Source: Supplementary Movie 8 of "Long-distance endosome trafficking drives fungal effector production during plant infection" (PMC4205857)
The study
The authors ask how the tip of a long fungal cell (hypha) entering a leaf communicates with the distant nucleus while the fungus produces effector proteins, which suppress plant defences. They examine early endosomes and several signalling kinases.

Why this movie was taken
To observe one of these kinases, the MAP kinase Crk1, in a hypha infecting a plant rather than in culture. The strain is SG200Crk1G3, a solo-pathogenic strain in which the endogenous crk1 gene is fused to triple GFP. Single panel: Crk1 is green; red is labelled plant epidermis (the source of the red signal is not stated for this movie). An arrowhead in the first frame marks the infection site, at the upper end of the hypha. Live imaging of maize tissue 1 day after infection; signals can move in and out of the confocal focus. 100 frames; no clock is printed and the frame interval is not given. Scale bar labelled 5, presumably µm.

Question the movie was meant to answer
How is Crk1 distributed in an invading hypha, and how does its signal behave over time?

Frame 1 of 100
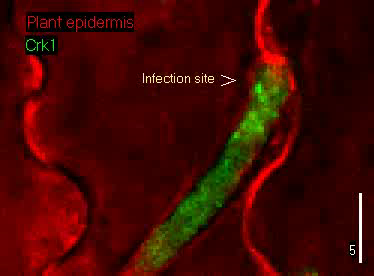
A hypha of *Ustilago maydis* is invading maize epidermis, its upper end meeting the lobed border of a plant cell at the marked infection site. To colonise living tissue, the fungus must secrete effectors that suppress defence, so conditions at the tip have to influence gene expression in a nucleus that may lie tens of micrometres behind. In cultured hyphae, kinesin-3 and dynein carry early endosomes both ways along microtubules, a possible route for such a signal. Crk1, a MAP kinase needed for morphogenesis and virulence, is a candidate messenger. Because triple GFP is fused to the endogenous gene, its signal reports Crk1 at about native levels, though not whether the kinase is active.

Crk1 now fills the cytoplasm of this hypha, which is roughly 2.5 µm wide, and brighter patches stand out over the haze, strongest in the few micrometres behind the infection site. The signal fades toward the rear, but the hypha may simply leave the focal plane there. No nucleus can be identified. The patches could be Crk1 on endosomes, other local accumulations or noise; a single frame cannot decide. The following frames can test whether discrete spots persist and travel along the hypha, as motor-driven carriers should, or merely flicker in place.

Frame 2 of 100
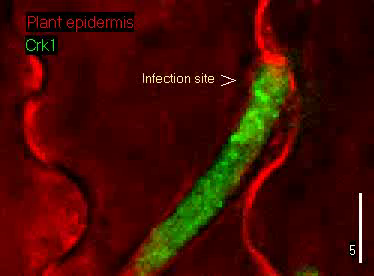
Crk1 stays spread through the hyphal cytoplasm, with its strongest patches still just behind the infection site. The kinase signal rises along almost the whole visible hypha in a single frame, including the dimmer rear. A small separate patch at the lower edge of the field brightens too, so a slight focus change or image processing explains the rise better than new Crk1 synthesis, which would be slow and confined to the fungus's own timing. The rear gain also warns against reading the tip-to-rear difference as a fixed gradient.

Some accumulations keep their place: one at the hyphal margin about 6 µm behind the end of the hypha at the infection site, and a fainter one on the opposite margin farther back. The brightest spot near the tip seems to shift rearward by under 1 µm, which could be short endosome movement or one patch fading as another appears. Directed transport is not yet shown, and the hyphal tip does not visibly advance.

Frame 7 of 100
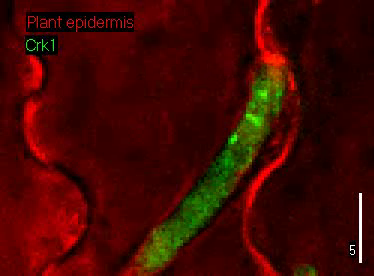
Crk1 now looks like two pools: a diffuse cytoplasmic one, and a few small accumulations that persist near the infection site. As the haze dims, three spots stand out in the first several micrometres behind the site. The marginal one stays within a fraction of a micrometre of its original place throughout. The one nearest the tip also remains in roughly the same region, while the middle one emerges from a broader patch. Repeated detection of the marginal spot argues against pure noise and suggests Crk1 held on a slow or tethered structure, possibly a paused endosome.

Farther back, spots come and go from frame to frame without a traceable path; the faint opposite-margin accumulation noted earlier did not persist. Some could be carriers moving too fast for this sampling, but focus and noise could also produce them. The haze dims in the hypha but not in the small separate patch, so a slight focal shift is likelier than rapid Crk1 loss. The tip does not advance.

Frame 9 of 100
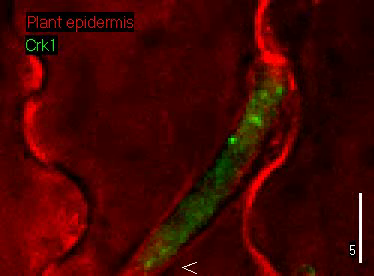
Crk1 remains partly concentrated in discrete spots while its diffuse cytoplasmic signal dims further, so the accumulations stand out more clearly. The marginal spot keeps both its place and most of its contrast, and the middle one shrinks to a compact focus without travelling, as expected if some Crk1 sits on paused or tethered structures. The spot nearest the tip weakens, while a small one near the opposite margin sharpens where faint signal already lay; this need not mean transfer between them.

At the rear of the visible hypha, a small Crk1 spot emerges beside a newly added arrowhead, so the authors probably mark a signal to follow. It could be a Crk1-carrying endosome entering the plane of focus, but it shows no clear path yet.

The small separate patch now dims too, which weakens my earlier inference of a shift confined to the hypha; wider focus change or bleaching is also plausible.

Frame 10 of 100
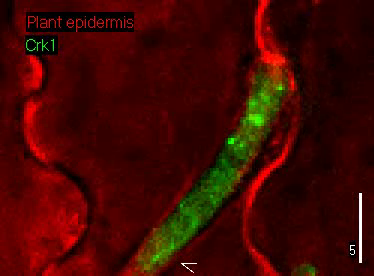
Crk1 may be starting a forward trip at the rear of the visible hypha: the spot beside the arrowhead now lies about 0.7 µm closer to the infection site, and the authors' arrowhead shifts slightly with it. That would fit an endosome carrying the kinase toward the tip, but one step could also be one spot fading as another appears. Even if it is transport, direction alone cannot name the motor about 16 µm back, because in cultured hyphae only the apical microtubules are uniformly oriented.

The middle and marginal accumulations near the site barely move, so Crk1 there still behaves as if paused or tethered; a faint spot beside the marginal one appears without a traceable origin.

Diffuse Crk1 signal rebounds in the hypha and the small separate patch together. This rapid recovery argues against bleaching as the main cause of the earlier dimming, and favours focus or image processing over synthesis.

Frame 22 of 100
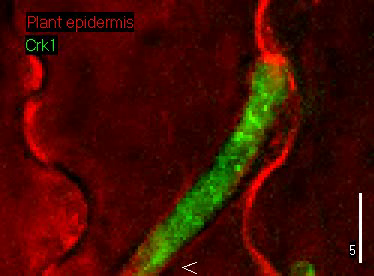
Crk1 now shows sustained movement in both directions, which strengthens the earlier hint of a forward trip. The rear spot travels about 2 µm toward the infection site by frame 14, then reverses and returns close to its starting region by frame 22, where it blends into the haze. Several ordered steps each way fit a motor-driven carrier, probably an early endosome, better than flicker, though diffusion of a particle remains possible. In cultured hyphae such reversals come from kinesin-3 and dynein sharing one endosome or from switching microtubules; these frames cannot tell which.

Near the site, a new spot at the margin opposite the long-lived one appears by frame 14 and stays almost still, so it may have arrived and paused. The long-lived spot drifts about half a micrometre and then holds, while the middle accumulation breaks up, so "tethered" was too strong for that one.

By frame 22 faint signal also speckles the surrounding plant, so the overall brightening is probably processing or gain.

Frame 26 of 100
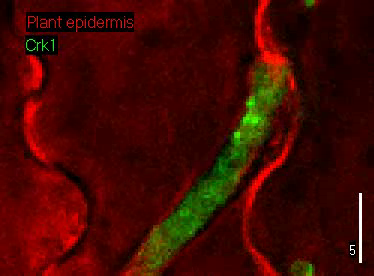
Crk1 appears to stay for longer at sites close to the infection point, while individual accumulations there form and disperse. The brightest accumulation and the one behind it on the hyphal margin barely shift, and the latter briefly looks stretched before becoming compact again. About 1.2 µm ahead of the brightest one, a further marginal spot emerges by frame 24 and holds its place with no traceable approach. This would fit carriers arriving quickly and pausing, but entry into focus is equally possible. The spot on the opposite margin creeps roughly half a micrometre toward the site and is lost in the haze by frame 26, so its stillness was probably a pause rather than anchoring.

At the rear, the Crk1 carrier continues its return away from the tip by about another 0.6 µm at frame 23. No clear spot can be followed after that, and the arrowhead disappears by frame 26; the carrier may have left the focal plane or moved on out of the visible hypha.

Diffuse Crk1 signal dims as the speckle over the plant fades, so gain or processing probably contributes, not just Crk1 loss. The hyphal tip does not advance.

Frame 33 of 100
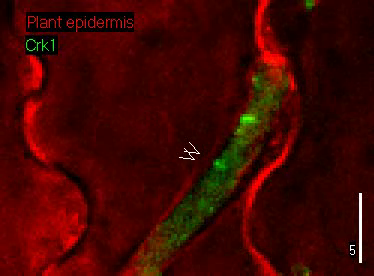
Crk1 now leaves a long-held position near the infection site and moves rearward, the direction a tip-to-nucleus messenger would need. The marginal spot barely shifts until frame 28, then moves about 2.4 µm back in ordered steps by frame 33, following the authors' arrowhead. It is faint around frame 29, so continuity there partly rests on their mark. This corrects my view of it as possibly tethered: a long-paused carrier, probably an early endosome, fits better. In cultured hyphae, apical microtubules point their plus ends at the tip, so dynein is the likely motor if that holds here. The spot stops far short of any visible nucleus, so signal delivery is not shown.

The brightest accumulation stays put, so the spot's departure is not whole-cell drift. The marginal spot ahead of it fades by frame 29 without a traceable path. The second arrowhead at frame 33 has no clearly separate spot yet. Diffuse Crk1 signal rises at frame 31 and then dims along with the separate patch, again suggesting focus or gain.

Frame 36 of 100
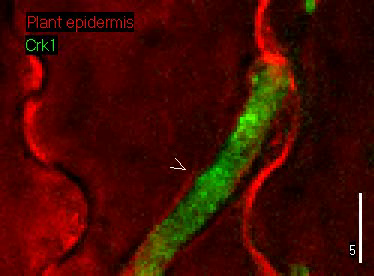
Crk1's rearward run from its long-held site slows, then becomes hard to follow. The spot covers only about 0.6 µm by frame 35, after roughly 0.5 µm per frame on average during its earlier run, and it broadens from frame 34 onward. By frame 36 it has dissolved into a wide patch, so any further rearward progress rests mainly on the authors' arrowhead. The slowing could be a carrier losing motor engagement or pausing; blurring and rising haze could also hide it. The second arrowhead at frame 33 probably marked the same spot, as no second carrier emerged there.

The brightest accumulation near the infection site stays in place. A smaller marginal spot brightens about 1 µm behind it at frame 34, and the two then join into an uneven cluster, which could mean a second carrier pausing alongside, though no approach is traceable. Diffuse Crk1 rises together with the separate patch and plant speckle, again favouring gain or processing over synthesis.

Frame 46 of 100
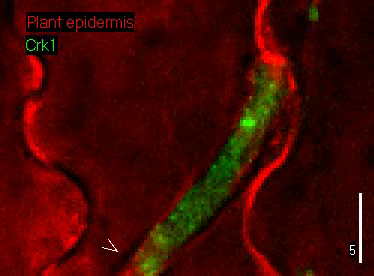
Crk1's rearward carrier most likely reverses. The spot that had slowed holds near its farthest point through about frame 38, then steps back toward the infection site by just over 2 µm to frame 43, within 2 µm of the brightest accumulation. A run, a pause and a return fit one endosome switching from dynein to kinesin-3, although the haze around frames 36 and 37 could hide an exchange between two carriers.

The authors' arrowhead implies something else: it moves about 1.4 µm farther from the site between frames 36 and 39, where a separate Crk1 spot stands almost 3 µm behind the first one's turning point and remains until about frame 44. Signal linking the two positions is no stronger than the surrounding patches, so this may be a second carrier that had overlapped the first.

From frame 44 the returned signal splits and fades, and by frame 46 only the stationary accumulation is distinct there, so joining is not shown. Movement past a stationary pool argues against bulk flow and fits two-way endosome traffic.

A new arrowhead at frame 46 marks the rear, about 6 µm from the last, where brighter Crk1 patches have no traceable link to the earlier carriers. Diffuse Crk1 and the separate patches dim together, again suggesting gain or focus.

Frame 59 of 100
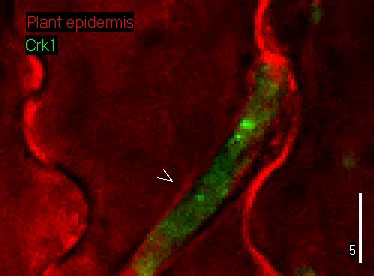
Crk1 makes its longest forward trip so far, riding a carrier that then pauses. A spot leaves the rear at frame 46 and advances about 6 µm toward the infection site by frame 57, at a steady half-micrometre or so per frame, in step with the authors' arrowhead. It is faint in frames 48 and 50 but clear in most others, then stops roughly 11 µm behind the site to frame 59. So long a one-way run is hard to explain by diffusion and fits endosome transport, probably by kinesin-3 if microtubule plus ends face the tip this far back.

The brightest accumulation stays in place. A smaller Crk1 spot on the margin moves from about 2.5 to 1.2 µm behind it between frames 52 and 54, then settles there as a companion. A similar companion formed there near frame 34, so carriers may repeatedly pause at this site.

Inside the neighbouring plant cell, a rounded body drifts about 3 µm after entering view, probably an autofluorescent organelle carried by plant streaming. The other separate patches may be similar, making them weaker controls for gain than I assumed.

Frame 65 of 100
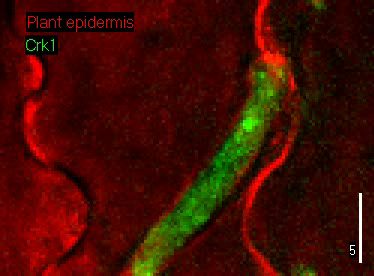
Crk1's forward-travelling carrier remains paused. Its spot holds position about 11 µm behind the infection site through frame 63, creeping rearward by less than half a micrometre, then blurs at frame 64 and is lost in the haze by frame 65. The pause is therefore several times longer than a single step, as when a carrier loses motor engagement, but the frames don't show whether it later leaves or simply goes out of focus.

Near the site, Crk1's brightest accumulation and its companion also stay still, so this is probably a place where carriers linger. A marginal spot lies about 1 µm behind the companion at frame 61 and another about 1.7 µm behind it at frame 63. They could be one carrier moving rearward, but frame 62 shows no clear link.

The rounded body in the neighbouring plant cell vanishes by frame 61 while Crk1 spots persist, supporting its being a separate plant structure. At frame 65 diffuse Crk1 brightens together with plant speckle, again more like gain or processing than synthesis.

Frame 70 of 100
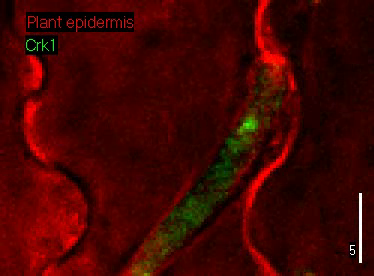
Crk1 mostly stays in paused accumulations in this interval, and no spot makes a traceable long run. The brightest one, about 5 µm behind the infection site, barely shifts while the signal just behind it rearranges. A companion lies about 1 µm behind at frame 67. At frame 68 a discrete spot stands nearly 2 µm behind, and by frame 69 the bright accumulation is elongated rearward and that spot has faded. A carrier stepping back and forth could produce this, but so could separate patches forming and dispersing.

Farther back, the carrier that stopped earlier probably has not left: weak Crk1 signal persists on its side of the hypha about 12 µm behind the site in most of these frames. A second, more marginal spot, about 13 µm behind, holds position from frames 67 to 69 and is then lost. Because both are present together, the second spot is better read as another carrier than as the first one moved rearward.

By frame 70 diffuse Crk1, the separate patches and plant speckle all dim, so gain or focus is likelier than kinase loss. The bright accumulation still stands out, supporting a genuinely concentrated pool. The tip does not advance.

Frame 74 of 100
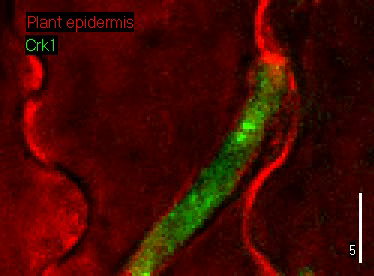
Crk1 again resolves into a pair of accumulations near the infection site, as it did around frames 34, 57 and 67. The main one holds its place about 5 µm behind the site. Its rearward tail becomes clearer by frame 72 and forms a compact companion about 1 µm behind by frame 74. Because the companion emerges from existing signal with no visible approach, it could be a carrier separating from a paused cluster, or simply one coming into focus. The repeated pairing at this position supports a preferred stopping place, but no exit from it is visible now.

About 12 µm behind the site, a faint Crk1 spot near the hyphal margin stays nearly still from frame 71 to 74. It continues the weak signal left where the forward carrier stopped, so that carrier has probably been paused all along. A second faint spot lies across the hypha from it, slightly nearer the tip, which suggests that more than one carrier is held here. No directed run is traceable.

Diffuse Crk1 brightens sharply at frame 74 together with plant speckle, favouring gain or processing over synthesis and possibly making the companion look sharper.

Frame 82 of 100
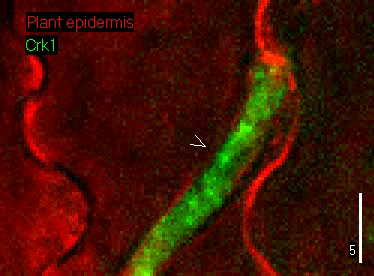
Crk1 leaves the stopping place near the infection site on a rearward-moving carrier. Through frame 77 the companion sits about 1 µm behind the main accumulation. It then steps back in every frame, and by frame 82 lies about 2.5 µm behind, newly marked by the authors' arrowhead from frame 81. The main accumulation stays put, which argues against drift of the hypha. This fits part of a paused cluster departing on an endosome, probably pulled by dynein if microtubule plus ends face the tip here. Another weak patch lies farther back on the same margin at frames 79 and 80, which limits certainty in those two frames, but the ordered steps favour one moving spot.

Farther back, Crk1 at the other stopping region, 11 to 12 µm behind the site, becomes brighter and rearranges. A spot there moves about 1.3 µm toward the tip from frame 77 to 80, then a compact spot stands again near 12 µm by frame 81. That could be one carrier stepping forward and back, or one leaving while another comes into view.

Diffuse Crk1 dims, then rebounds from frame 79 with plant speckle, again suggesting gain or processing.

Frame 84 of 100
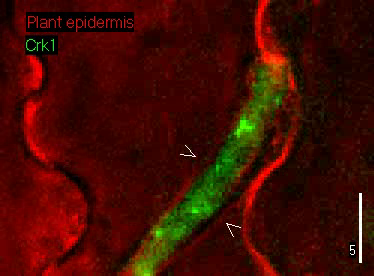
Crk1's rearward carrier keeps moving, which strengthens the case that the companion left the stopping place rather than fading while another patch brightened. The spot steps back about 0.4 µm in each of the two frames, following the authors' arrowhead, and by frame 84 lies over 3 µm behind the main accumulation. That accumulation stays in place, so the hypha isn't drifting. Ordered steps in one direction along the margin fit an endosome moving on a microtubule, though the spot weakens as it goes and may be leaving focus, which limits confidence in its identity.

About 12 µm behind the infection site, the lingering Crk1 accumulation tightens into a compact spot with little net movement. A new arrowhead on the opposite side of the hypha lies level with a fainter spot at that margin, slightly nearer the tip, so the authors may be about to follow a second carrier, but no run has started yet. Farther back still, near 15 µm, a further compact Crk1 spot appears at frame 83 without a visible approach.

Diffuse Crk1 dims with the plant speckle, again favouring gain or processing.

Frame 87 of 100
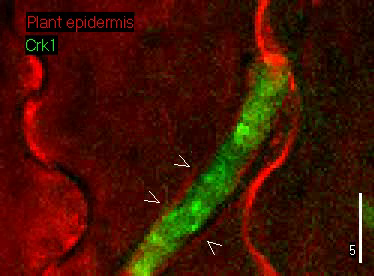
Crk1 probably now rides at least two rearward carriers on opposite sides of the hypha. The one from the stopping place near the infection site nearly pauses through frame 86, then jumps about 0.7 µm to lie over 4 µm behind the main accumulation. On the opposite margin, a fainter spot moves back over 1.5 µm and is clear at frame 87, although its middle steps rest partly on the arrowhead following it. The bright central accumulation about 12 µm behind the site hardly moves, and the compact spot near 15 µm shifts back only about half a micrometre before settling.

Uneven steps beside stationary pools fit endosomes pausing and running on separate microtubules better than cytoplasmic flow. The motor, dynein or kinesin-3, depends on microtubule polarity, which is unseen here. A third arrowhead from frame 86 also shifts rearward, but only toward a broad patch, so a third carrier isn't established. Diffuse Crk1 rises with plant speckle at frame 87, again suggesting gain or processing.

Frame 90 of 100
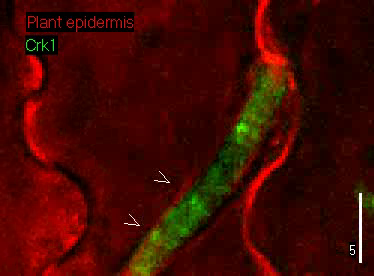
Crk1's rearward carriers keep running, and two now reach places where the kinase had already gathered. The carrier from the stopping place near the infection site moves back about 0.6 µm by frame 88. By frame 90 it has probably reached the central accumulation about 12 µm behind the site, which then shows two lobes. It has travelled about 5 µm since it left the companion position. This suggests endosomes pause or cluster at preferred positions, though overlap in projection would look the same.

The third arrowhead now has a distinct Crk1 spot beside it at frame 88, so a further carrier is better supported than I allowed. It heads rearward by about 1.4 µm and merges with a patch already present at the margin, leaving its final step uncertain. The carrier on the opposite margin loses its arrowhead after frame 88 but remains visible, slowing to small rearward steps and moving slightly inward from the margin by frame 90, as if approaching a pause.

Crk1's main accumulation stays in place, arguing against drift. Diffuse Crk1 dims with plant speckle at frame 90, so kinase loss isn't implied.

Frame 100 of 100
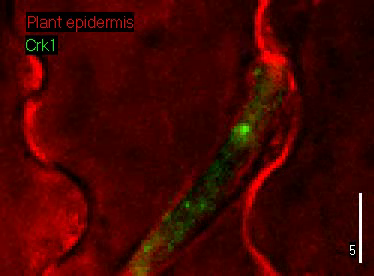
Crk1 ends the movie mostly paused in the two regions where carriers stopped before, after one more rearward run. The carrier on the margin facing away from the other two rests about 14 µm behind the infection site through frame 92. It then probably moves another 2.5 µm or so toward the rear by frame 97, in ordered but faint steps, and is lost where the hypha leaves view. The carrier that reached the rear patch also advances about half a micrometre by frame 92, then stalls and fades.

About 12 µm behind the site, the two-lobed accumulation resolves by frame 95 into two spots roughly 1 µm apart across the hypha, which hold nearly still to frame 100. If one is the newly arrived carrier, it has stopped beside the other rather than fused with it. The main accumulation keeps its place; signal trailing it at frames 92 and 95 comes and goes without a traceable departure.

As diffuse Crk1 dims by frame 100, these spots persist and a faint one appears near the tip; focus or gain could explain the dimming.

Overall, Crk1 is partly diffuse and partly on spots that pause and move both ways, consistent with endosome transport. Neither endosome identity, kinase activity nor arrival at a nucleus is shown.

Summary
The corn smut hypha, growing inside maize epidermis, keeps Crk1 in two pools: diffuse in the cytoplasm and concentrated in small spots. A kinase carried between tip and nucleus could help match effector production to conditions at the infection site. At the rear, a spot travels about 2 µm toward the site by frame 14, then returns by frame 22. Nearer the site, a spot that had long been still runs about 2.4 µm rearward during frames 28–33, slows, and most likely reverses, coming back about 2 µm by frame 43. Another moves about 6 µm forward in frames 46–57 and pauses about 11 µm behind the site. From frame 78 to about 90 a carrier runs about 5 µm rearward from near the site, and one on the opposite margin moves a similar distance, with a pause, between frames 84 and 97. An accumulation about 5 µm behind the site stays bright; it creeps rearward only about 1 µm in 75 frames while the plant walls do not move, so drift does not explain the runs. By frame 100 most visible spots are paused and the diffuse signal is dim. Early endosomes driven by kinesin-3 and dynein probably explain the two-way motion. The tip does not visibly advance.

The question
The movie answers it partly. Distribution is fairly clear: Crk1 is diffuse throughout the visible hypha and enriched in spots, best separated in frames 46 and 100. Behaviour over time is also supported: spots pause, move both ways and reverse, shown by frames 10–22, 28–43, 46–57 and 78–90. In frames 36–39 the authors' arrowhead goes on rearward while the clearest spot turns back, so two carriers may overlap there. Overall brightness is unreliable, since it often changes together with plant speckle. Without a frame interval, no speed can be given. This movie has no endosome marker, visible nucleus or activity readout. Another movie of the study shows a Crk1 spot travelling together with a Rab5a-marked endosome away from the tip, which supports endosomal identity here by analogy. The nucleus is probably out of view: in the study's movie of an invading hypha it lies about 25 µm behind the tip, whereas less than 20 µm is visible here. Signalling and delivery are therefore not shown.

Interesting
1. Crk1 lingers about 5 µm behind the infection site, where a companion spot repeatedly appears (near frames 34, 57, 67 and 74). One companion seems to arrive from the rear in frames 52–54 and one leaves rearward from frame 78, so this may be a stopping place where endosomes change direction. In this fungus, endosomes usually pause before rebinding a motor, and dynein loads mainly at microtubule plus ends but also farther back (PMC4148197). I am fairly sure of the persistence but unsure of the cause. Imaging Crk1 with a Rab5a marker and a microtubule label, then bleaching the spot, would test it.

2. Spots pause repeatedly about 11–13 µm back. The carrier that stops there at frame 57 leaves weak signal in place for about 20 frames, and two spots sit side by side in frames 95–100. Microtubule ends or overlaps could hold carriers there, though focus may mislead; confidence is moderate. Rapid three-dimensional imaging with a microtubule plus-end marker, plus conditional dynein or kinesin-3 mutants, would help.

3. The spots stand out whenever the diffuse signal dims, as at frames 9, 50, 70 and 100. The first three dips recover, so bleaching cannot be the main cause of those; focus or gain is likelier. Whether bound Crk1 also exchanges slowly is open, and confidence is low. Photobleaching recovery of each pool, with a co-expressed inert cytoplasmic fluorescent protein as reference, would separate these.

